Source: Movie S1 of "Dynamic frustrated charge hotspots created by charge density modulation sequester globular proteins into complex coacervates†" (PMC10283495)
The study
The authors make cell-free droplets (complex coacervates) by mixing a positively charged polypeptide, poly-L-lysine, with a negatively charged one, PEG-b-poly(aspartic acid), as a synthetic model of biological condensates. They lower the linear charge density (σ) of the polyanion by attaching neutral side groups and test how the droplets interact with globular proteins.

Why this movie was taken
It follows ready-made droplets exposed to a protein in the surrounding solution. The polyanion carries hydroxypropyl groups (PEG-P(Asp-Pr-OH), σ = 0.46). Grey is a transmitted-light-type image of the droplets; red is rhodamine-labelled β-galactosidase, a large enzyme (540 kDa) that is negatively charged at pH 7.4. The polymers are not described as labelled here. Single panel; the printed clock runs from 00 to 44 min; scale bar 20 µm. A text caption scrolls below the image and is not part of the sample. The exact moment of protein addition and the salt concentration are not stated for this movie. There are no cells.

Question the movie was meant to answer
Where is the labelled protein relative to the droplets over time, and do the droplets themselves change?

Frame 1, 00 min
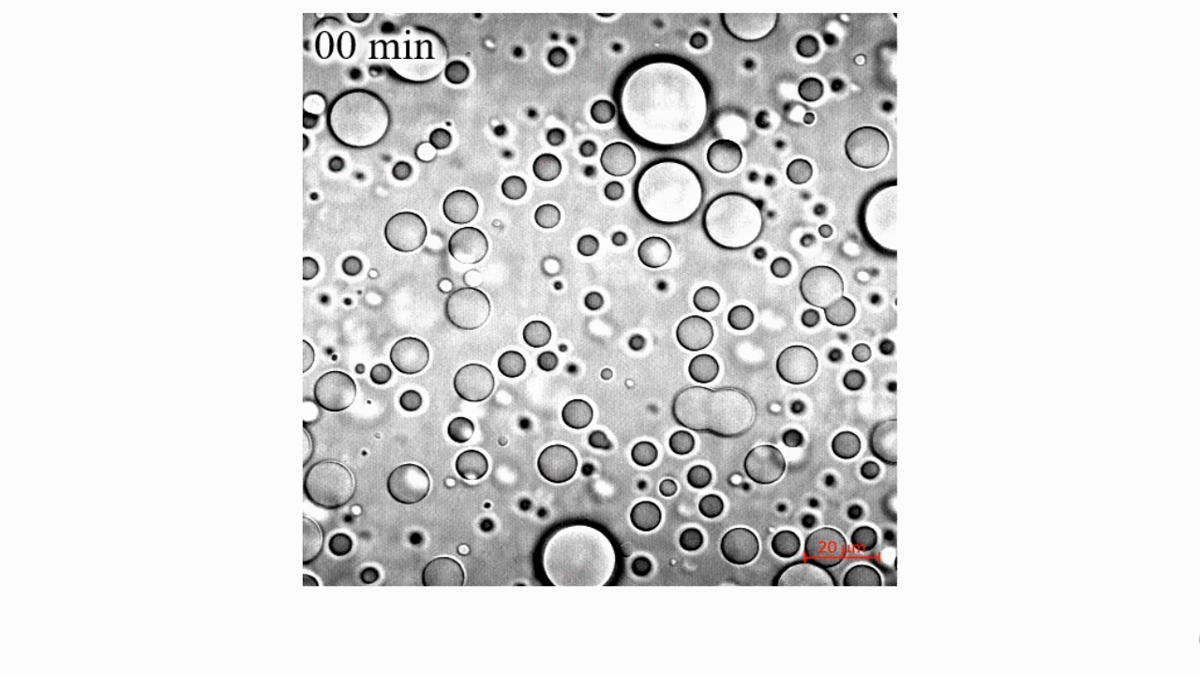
Poly-L-lysine and the weakly charged polyanion PEG-P(Asp-Pr-OH) have condensed here into a polymer-rich phase, held together by many reversible ion pairs and by the entropy gained when small counterions are released. The droplets are smooth and round, from about a micrometre to over 20 µm across, as expected for a liquid whose surface tension minimises its area. One large pair joined at a waist, and a smaller teardrop-shaped pair, may be coalescing, although droplets overlapping at different heights would look similar in a single image. Differences in brightness between droplets mostly reflect focal height, so they say little about composition.

The experiment tests how this loosely paired network meets β-galactosidase, a large, negatively charged enzyme. Hydroxypropyl groups have lowered the polyanion's charge density, so the enzyme could plausibly compete for polylysine. It might then enter the droplets, stay adsorbed at their surface, or pull polylysine away and reorganise or dissolve them; exclusion is also possible.

At 00 min no rhodamine signal is discernible inside the droplets, at their edges or in the solution. The enzyme has therefore either not reached this field or is too dilute to show, and the droplets appear intact, without internal cavities or shells that I can identify, giving the baseline for what follows.

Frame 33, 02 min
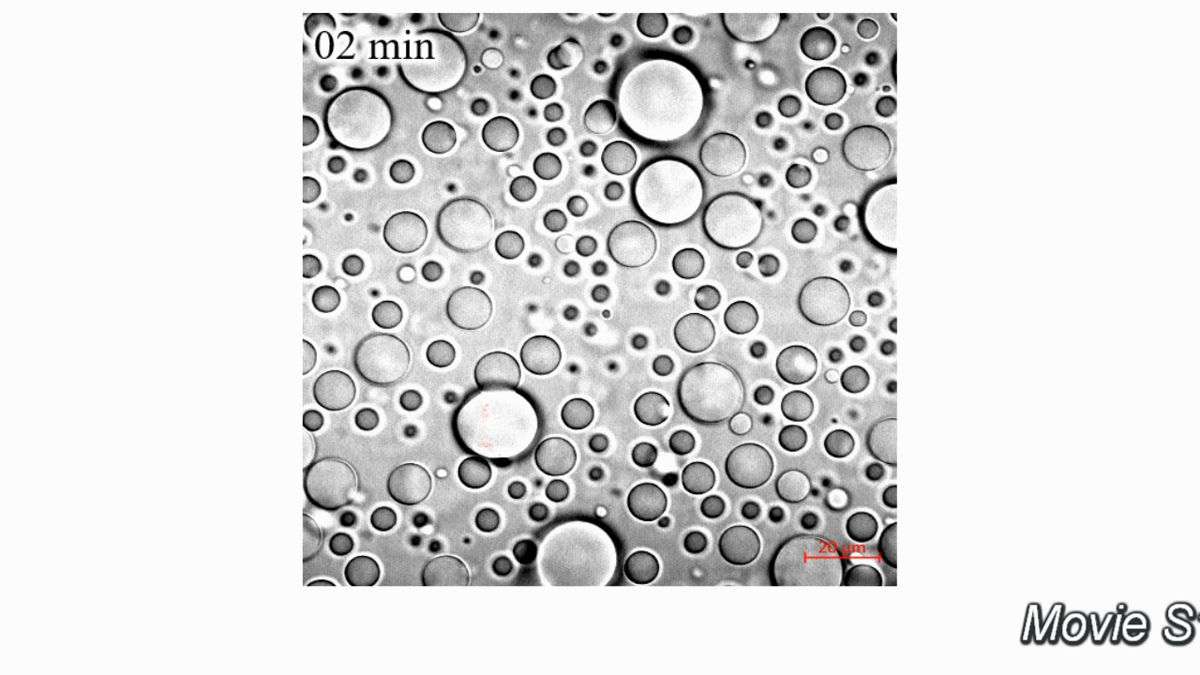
The droplets are behaving as liquids and coarsening by coalescence. Within the first minute the waisted pair became one round droplet about 17 µm across, and the teardrop pair rounded into one of about 13 µm. Both sizes are roughly what merging the two volumes would give, so the earlier suspicion of overlap at different heights is now unlikely. The polylysine–polyanion ion pairs must break and re-form fast enough for surface tension to reshape whole droplets within a minute.

A droplet about 21 µm across appeared between 01 and 02 min where only much smaller ones had been, and more small droplets are now sharply visible. Dense droplets probably settled or drifted into the focal plane, so not all of this is growth in place.

The first trace of β-galactosidase has probably come with it. Faint rhodamine-channel specks lie in this new droplet alone, while the older large droplets, nearly as bright in transmitted light, show none. It may have met enzyme higher in the sample before it sank. The signal is weak, and a very bright droplet hides most label in this merged image, so the amount cannot be judged. There is no labelled rim, filled interior or dissolution.

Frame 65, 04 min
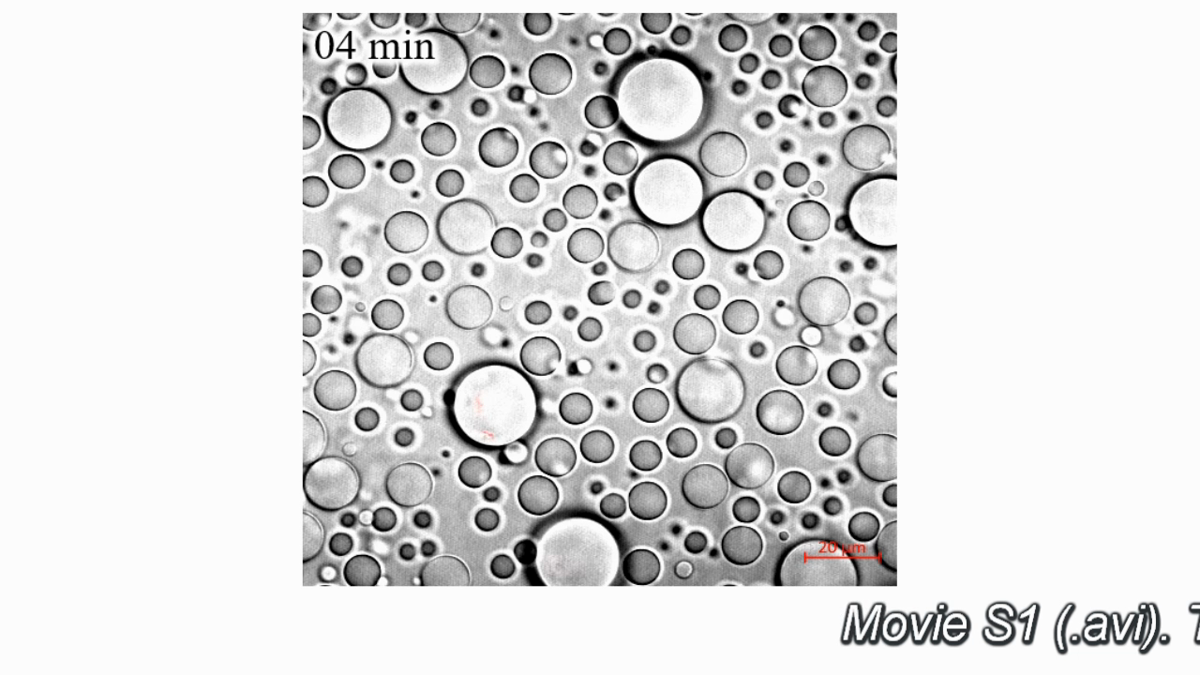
The droplets keep coarsening as liquids. Between 02 and 03 min the roughly 21 µm droplet absorbed the 12 µm neighbour touching its upper edge. The product is a single round droplet about 22 µm across, shifted toward that neighbour, which is close to the size expected if their volumes simply added. The polylysine–polyanion network is therefore still rearranging freely, with no sign of a skin that blocks fusion.

Elsewhere, many of the smallest droplets have given way to more mid-sized ones. This probably combines coalescence with settling from above, since most of these mergers happened unseen between clock steps. The largest droplets barely moved, so they probably rest on the glass. Bright blobs within some droplets also occur in the open solution, so they are more likely out-of-focus droplets overhead than internal cavities.

The rhodamine-channel specks stayed with the large droplet through its fusion and remain in its interior outline, with none in other large droplets. That fits a little β-galactosidase held in or on this one droplet. Elsewhere there is still no convincing enzyme uptake, and no rim or filled interior.

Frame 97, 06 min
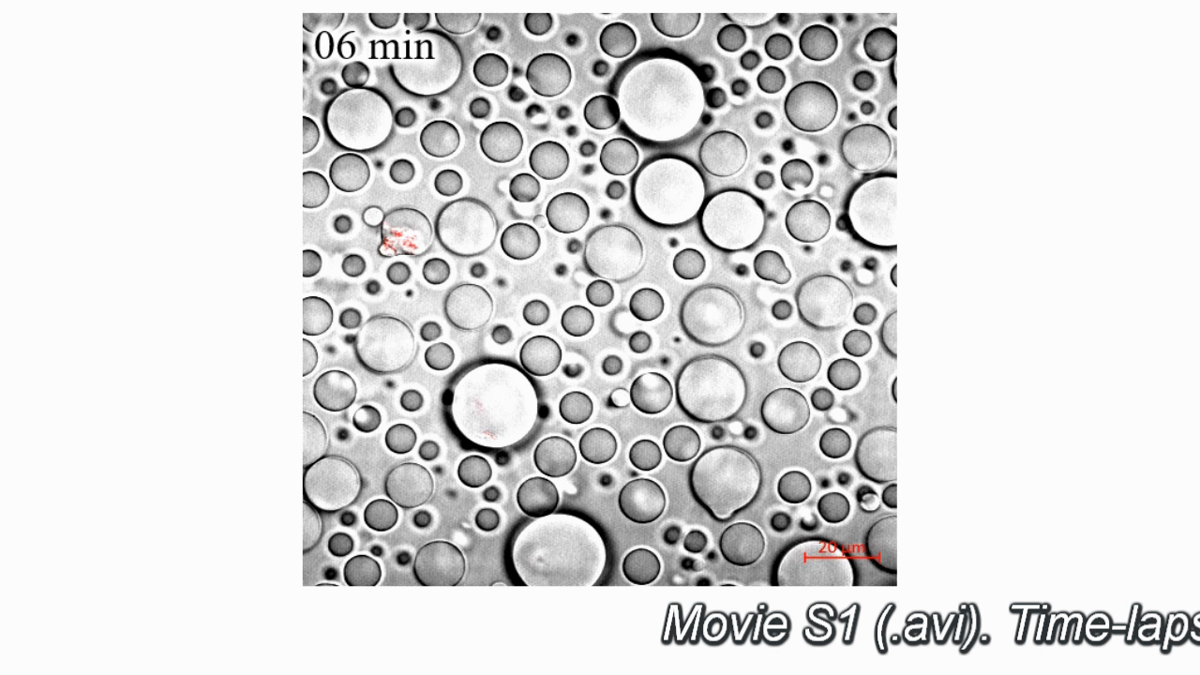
The droplets are still liquid and are coarsening by fusion. In the lower right, one of two touching droplets, each about 12 µm across, enlarged by 05 min. By 06 min a single droplet of about 18 µm had replaced the pair, with a small nub that is probably another droplet being absorbed. A smaller joined pair also appears caught mid-fusion. The large droplet at the bottom edge grew from about 21 to 24 µm and shifted toward the small neighbour that vanished from its left side. That neighbour is too small to supply the gain, so material probably also arrived from above or below the focal plane.

The first strong β-galactosidase signal appeared between 05 and 06 min, as a patch in the lower half of one mid-sized droplet whose edge there became irregular. It looks like a clump, perhaps complexed with polylysine, landing on or entering the droplet. Glare cannot account for it: equally bright droplets stay unlabelled, and the brightest parts of the patch would hide label rather than create it. Apart from the faint specks in the brightest droplet, other droplets show no general uptake or labelled rim.

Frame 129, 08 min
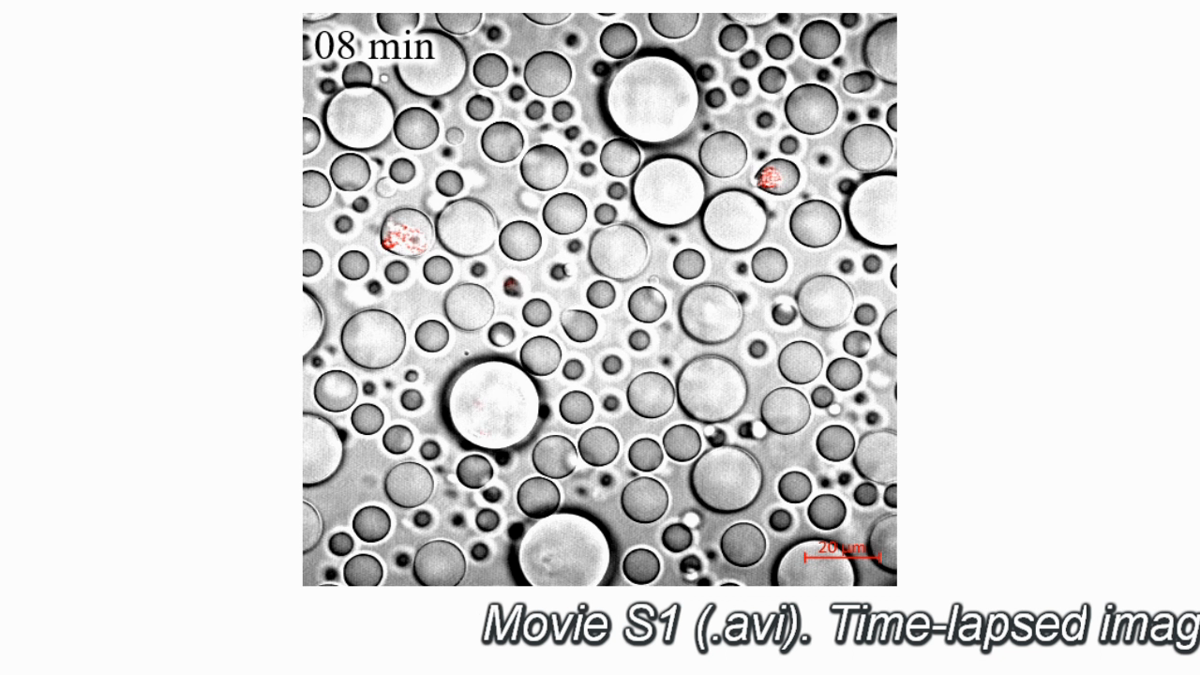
The droplets remain liquid and keep fusing, while the labelled enzyme seems to reach them as discrete clumps. By 07 min the droplet with the nub had become round and the small joined pair had relaxed into one sphere. By 08 min the large upper droplet had shifted toward a small neighbour that vanished, probably absorbing it.

The patchy droplet regained a smooth outline, but its rhodamine signal is still granular and now extends further across it. Polymer at its surface still flows, while the labelled material has not mixed evenly. Between 07 and 08 min similar patches appeared in one side of a roughly 10 µm droplet and on a small dark particle in the open solution. Signal on something dark confirms that these patches are labelled material rather than glare.

These may be β-galactosidase aggregates, perhaps with polylysine, landing on or entering droplets. Even uptake from solution should label all droplets, yet most remain unlabelled and none has a clear rim.

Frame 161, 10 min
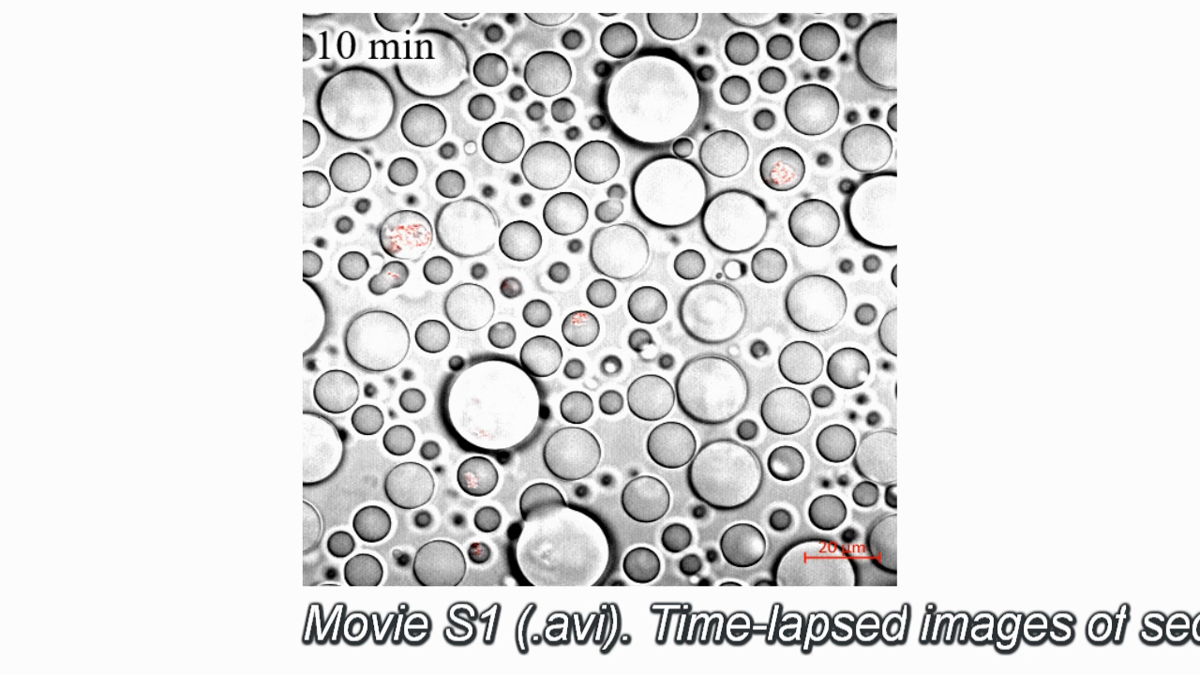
The droplets are picking up granular labelled material one at a time while fusion continues, which favours delivery of clumps over even uptake from solution. By 09 min a rhodamine patch sat at the edge of a roughly 9 µm droplet, just where it had looked pointed and bright a minute earlier. By 10 min patches also marked another mid-sized droplet, a small dark one and a pair apparently mid-fusion. Some bright out-of-focus bodies touching droplets may therefore be aggregates, or droplets carrying them, arriving from above.

In the patch-bearing droplet at upper right, the label moved from the margin toward the interior as the outline rounded, and the irregular labelled particle now looks like a small round droplet. Both suggest polymer liquid wetting and engulfing β-galactosidase clumps. The interior patch also looks paler, but its core has turned white in a brighter transmitted image, which masks label, so this is not evidence that the clump has loosened.

Below the central large droplet, two 11 µm neighbours became one 14 µm sphere, so patch arrival has not stopped fusion. No droplet shows a rim or dissolution.

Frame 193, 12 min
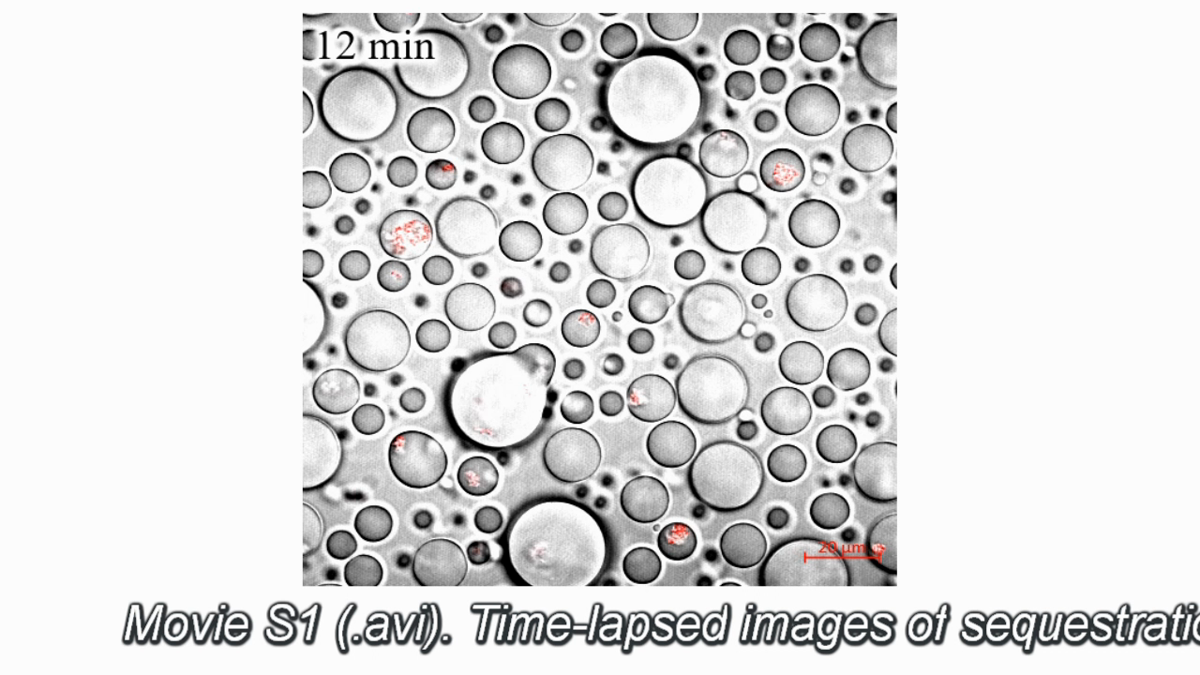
Arrival of labelled β-galactosidase is speeding up, still droplet by droplet, while the polymer phase stays liquid. By 11 min, label marked the edge of a small droplet at upper left and was scattered across another near the lower right. By 12 min, at least three more droplets carried patches, mostly near their margins, as expected if clumps dock from outside. The lower-right droplet also enlarged, and its label gathered toward one side, suggesting that a clump is being wetted and moved rather than dissolved.

The patch-bearing pair became one sphere by 11 min, yet its label stayed a compact spot. The host polymer therefore flows faster than this material disperses. The enzyme may be held in aggregates or polylysine-rich complexes, although so large a protein would also diffuse slowly through dense polymer.

The bottom large droplet absorbed its upper neighbour by 11 min. At 12 min the central one is joined to a neighbour, and a newly patched 15 µm droplet is still slightly oval, apparently after merging. Most droplets remain unlabelled, with no rims or clear dissolution.

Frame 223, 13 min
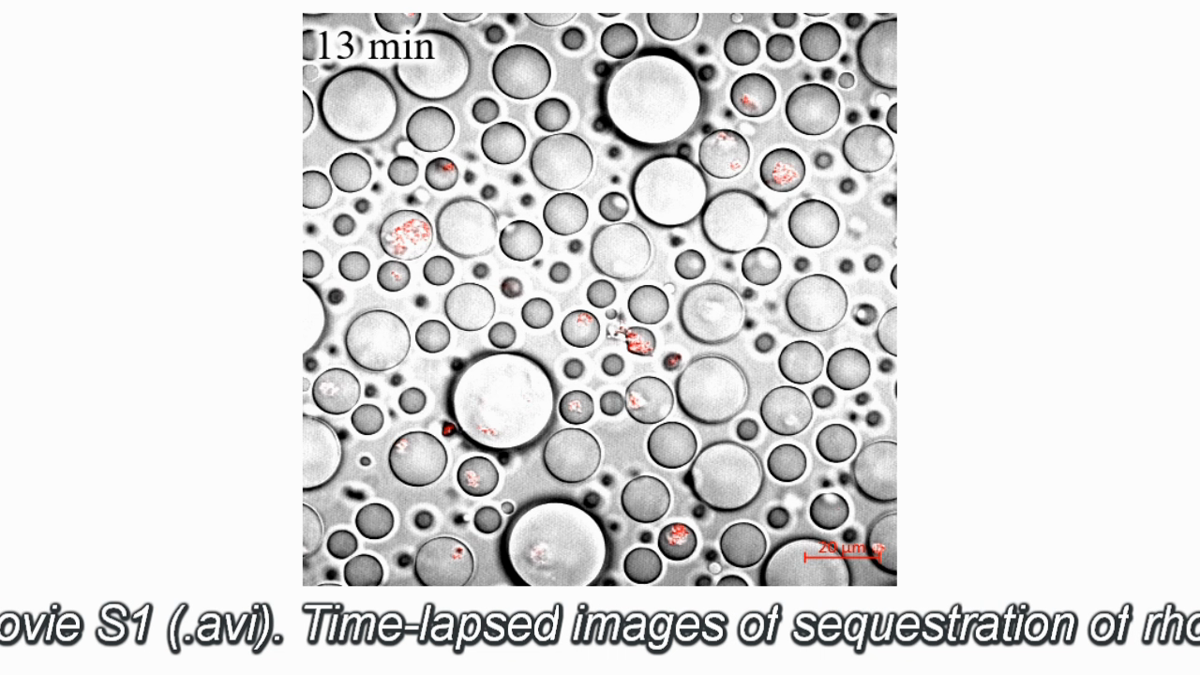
Β-Galactosidase clumps are now caught between solution and droplet, the clearest support yet for aggregate delivery. Near the centre, a granular, partly labelled mass protrudes from a small droplet that was round and unlabelled at 12 min. That droplet is now angular, probably because the clump is only partly wetted and resists the rounding effect of surface tension. Two compact labelled particles also appear, one close by and the other beside the large central droplet. A bright out-of-focus body over another small droplet has given way to a rhodamine patch, as expected if it was an aggregate settling from above.

Label probably also spreads by fusion. At lower left, a small label-bearing droplet vanished as its larger neighbour gained a labelled spot and grew slightly. At upper right, two small droplets gave way to one patched 11 µm droplet, larger than their combined volume, so more material probably arrived. The central large droplet absorbed its attached neighbour and rounded up. Patches stay granular and most droplets unlabelled, without general dissolution.

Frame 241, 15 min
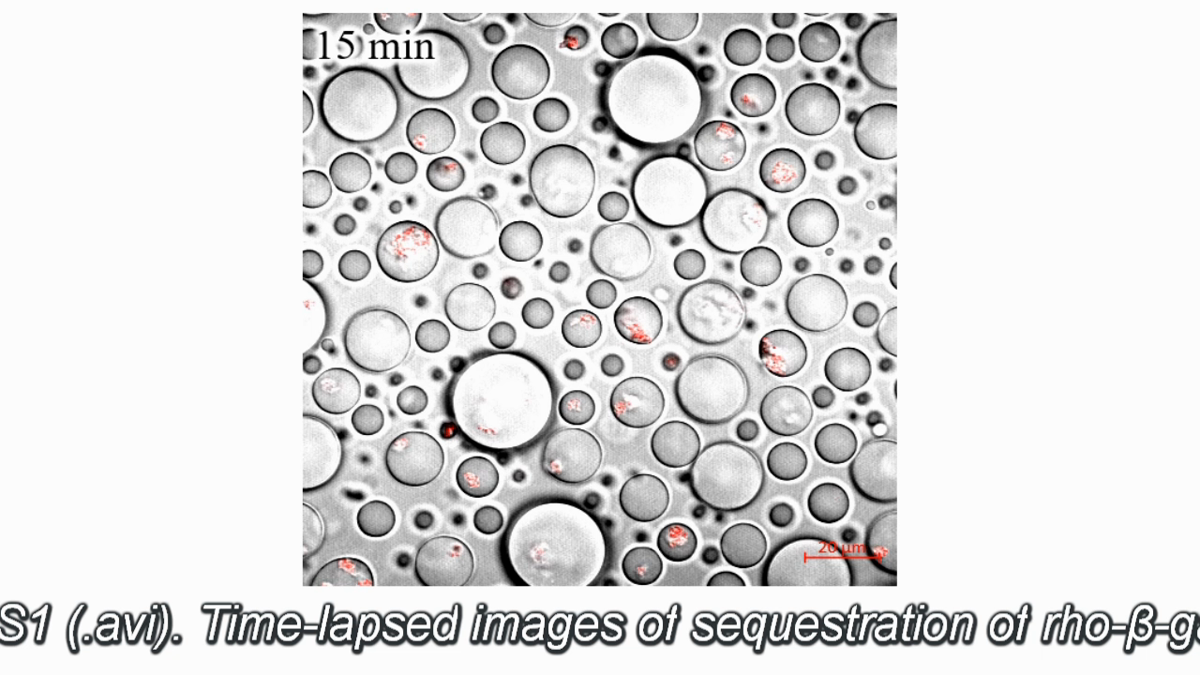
The liquid droplets are wetting and taking in labelled β-galactosidase clumps within a minute or two. The central angular droplet stayed distorted at 14 min, but by 15 min it and its unlabelled upper neighbour had become one smooth 12 µm sphere, with the clump gathered along its lower margin. Extra polymer from this fusion probably covered the clump and let surface tension restore the round shape. At right, an irregular, largely unlabelled-looking body lay beside a droplet at 14 min; by 15 min the droplet had shifted toward it and carried a dense labelled patch on that side, as expected for docking followed by engulfment.

Several more droplets gained patches, including the large one at the left edge. Fusion also spreads label: at upper left, a labelled droplet enlarged as its small label-bearing neighbour vanished.

Inside the droplets the label stays granular and off-centre, so the enzyme is probably still aggregated or bound in polylysine-rich complexes. Many droplets remain unlabelled, without rims or general dissolution.

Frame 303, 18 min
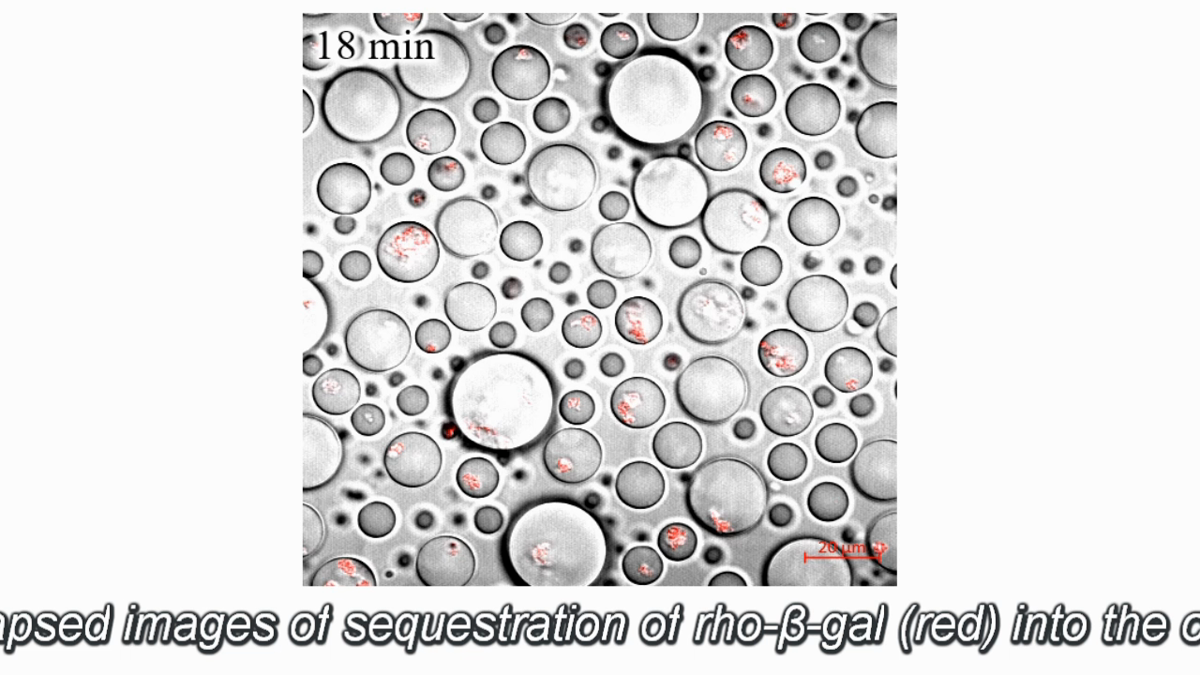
Droplets carrying β-galactosidase clumps can still fuse freely, so the label has not made a rigid skin around them. At lower right, an unlabelled 12 µm droplet showed a notch in its edge at 16 min. By 17 min it was joined to its 18 µm neighbour through a broad neck, with a dense labelled clump on one side of the waist. By 18 min they formed one 20 µm sphere, matching their combined volume, with the clump inside its lower margin. The arriving clump may have bridged the droplets and helped start fusion, or briefly slowed their rounding; steps of a minute cannot separate these.

The docked droplet at right has finished engulfing its clump: its dark, heavily labelled edge is now a looser trail across the interior. At least four other droplets gained label, one at upper right while fusing with its neighbour. The trails suggest clumps are stretched by internal flow rather than dissolved, since the label is still granular. No droplet shows a rim or general dissolution.

